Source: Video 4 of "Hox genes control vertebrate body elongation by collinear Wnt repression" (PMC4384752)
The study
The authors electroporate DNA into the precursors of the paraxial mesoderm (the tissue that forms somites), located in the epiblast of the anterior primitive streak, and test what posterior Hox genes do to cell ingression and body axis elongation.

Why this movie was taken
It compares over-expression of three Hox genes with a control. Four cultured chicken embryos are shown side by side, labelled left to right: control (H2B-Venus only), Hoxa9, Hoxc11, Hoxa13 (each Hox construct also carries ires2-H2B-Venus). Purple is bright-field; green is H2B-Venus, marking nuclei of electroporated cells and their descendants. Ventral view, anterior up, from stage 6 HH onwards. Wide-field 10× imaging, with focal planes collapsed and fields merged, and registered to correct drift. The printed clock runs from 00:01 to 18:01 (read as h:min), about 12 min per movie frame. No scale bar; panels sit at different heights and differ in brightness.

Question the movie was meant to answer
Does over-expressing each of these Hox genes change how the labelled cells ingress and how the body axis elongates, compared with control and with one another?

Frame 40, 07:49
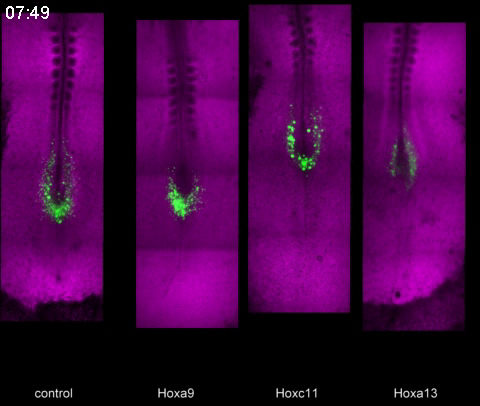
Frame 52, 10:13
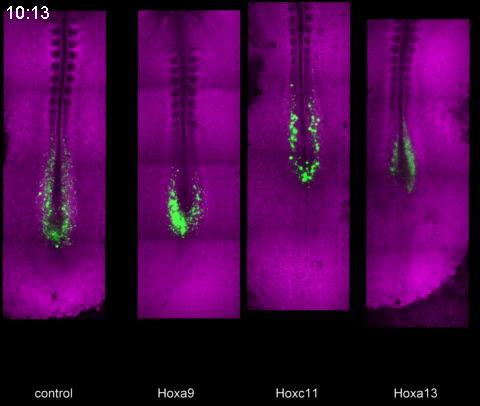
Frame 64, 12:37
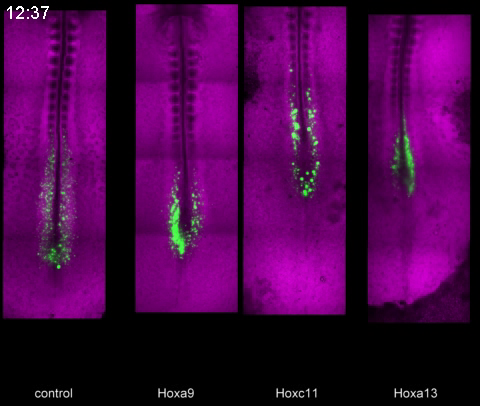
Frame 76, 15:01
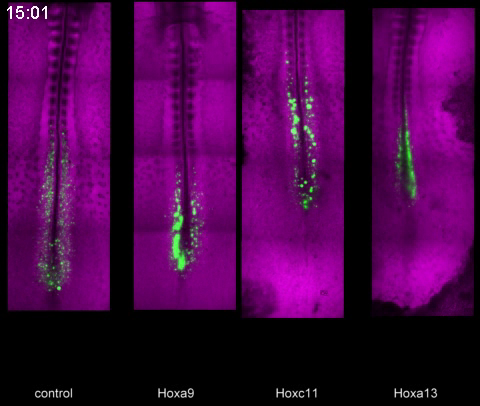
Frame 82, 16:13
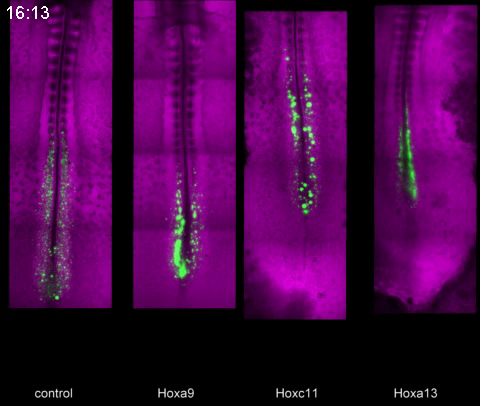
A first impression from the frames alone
Hoxa13 axis slows while somites keep forming, so the unsegmented tissue lengthens little. Frames: from 07:49 the Hoxa13 labelled tail end draws away from its somites about half as far as the control's. Its segmented region keeps growing, and the stripe front stays level with the same somites. Established: segmentation consumes presomitic mesoderm at its front, so continued segmentation with weak posterior supply should limit or shorten that tissue. Inference: Hoxa13 cells may lower posterior supply or motility without stopping the segmentation front. Only some cells are visibly labelled, so an effect on unlabelled neighbours is possible. The slowdown appears after 07:49 although Hoxa13 nuclei are visible by 01:49, which may reflect a dose or time threshold. There is one embryo per condition and starting stages are not matched.

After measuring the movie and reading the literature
Hoxa13 slows body lengthening while somites keep forming
In the one Hoxa13 chick embryo shown, the labelled tail end moves away from the somites about half as fast as in the one control while somites form at a similar pace, so the unsegmented tissue hardly lengthens; the source paper already reports this slowing and builds its model on it.

Two tests the claim needs cannot be run here: a second Hoxa13 embryo, and tracking of unlabelled cells. Everything below about Hoxa13 alone is 1 of 1 embryo against one plain control.

Within that limit the observation is real. Relative to a formed somite, the posterior end of the Hoxa13 label recedes at 5.9 px/h from 07:49 to 18:01, the control's at 11.8 px/h. The control adds seven clear somites, the Hoxa13 embryo six with a seventh forming, so a slightly slower pace is possible. From newest somite to label end, the control's unsegmented tissue grows from about 116 to 159 px; in Hoxa13 it stays between about 92 and 108 px. It stalls but does not clearly shrink. Almost all Hoxa13 elongation is used up by the new somites.

Measurements against a simple reading: the embryo was already slower before 07:49 (9.1 against 13.3 px/h), so the onset is not clean. The left stripe hardly advances while the right does, and tissue lies behind the label, so the label end is an imperfect axis end. Debris crosses the node early. One unlabelled dot behind the streak also recedes slowly (26 against 48 px, frames 40-64), which suggests, but does not show, an effect on unlabelled tissue.

Video 6 gives no repeat, because its Hoxa13 panel is the same embryo. Its other three panels all lack the slowing: DNA-binding mutant 13.4, Hoxa13+T 12.9 and Hoxa13+bcatLEF 11.8 px/h, against 7.6. One embryo each, this argues against electroporation damage.

The mechanism is not seen in the movie. The paper supplies it from groups: cells kept in the epiblast (Fig. 4H), modestly lower motility (Fig. 8 supp. 2B), and elongation rescued by bcatLEF (Fig. 8H) or T (Fig. 9C). The reader's dose threshold fits poorly with the paper's saturating over-expression.

The finding is in the source paper. Its abstract links slowed elongation and continued somite formation to a smaller presomitic mesoderm. Fig. 5C gives about 180 against 110 µm/h, and Fig. 5B follows the node of what appears to be this embryo, bending at about seven to eight somites. Fig. 11 draws tissue size as the balance of both speeds. The same imbalance occurs in normal chick development (PMC2836991), and mechanical perturbation also separates elongation from segmentation (PMC11466625).

What remains is small: presomitic and somite length in a Hoxa13 embryo, measured once. The first reader correctly rediscovered the paper's main result.

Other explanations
1. Poor health of this embryo, or the debris over its node at 00:25-03:49: cannot be excluded in one embryo; somites continue and group data agree; about 0.1.
2. Label end is not the axis end: partly true, since the left stripe lags and tissue lies behind the label. But Fig. 5B follows the node and bends similarly, and an unlabelled dot slows; about 0.07 as the main cause.
3. Registration, splice or scale artefact: distances are within a panel and relative to a somite; panels are about 104 px wide; below 0.03.
4. General developmental delay: somite pace is near control, but 6-7 against 7 somites leaves room for a small delay; about 0.05.
5. Time threshold for the second slowing: unresolved, not a rival to the main result.

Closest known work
PMC4384752 (source, opened): same experiment, apparently the same embryo, same conclusion. Left over: PSM and somite length in the Hoxa13 embryo are not plotted.
PMC2836991 (passages opened): in normal chick, PSM growth falls behind a constant somite speed and PSM shrinks; same logic, no Hox over-expression.
PMC11466625 (passages opened): pulling or compressing changes elongation speed while segmentation keeps its rate; same uncoupling, mechanical cause.
Young et al. 2009 (not opened; cited): Hox13 over-expression truncates the mouse axis.

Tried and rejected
Video 6 as a repeat: same embryo. Absolute label position: panels and somites move, so somite-referenced distances were used. Hoxc11 late slope: somite tracks merged or left the field. Somite counts in Video 6: stitching lines trapped some tracks. Control posterior dot after about frame 62: reaches the panel edge, so the frame 40-64 figure is a slight underestimate for control. Notochord tip as landmark: hidden by label. Three literature searches gave nothing closer than the source paper. A dose threshold: contradicted by the paper's saturation statement.

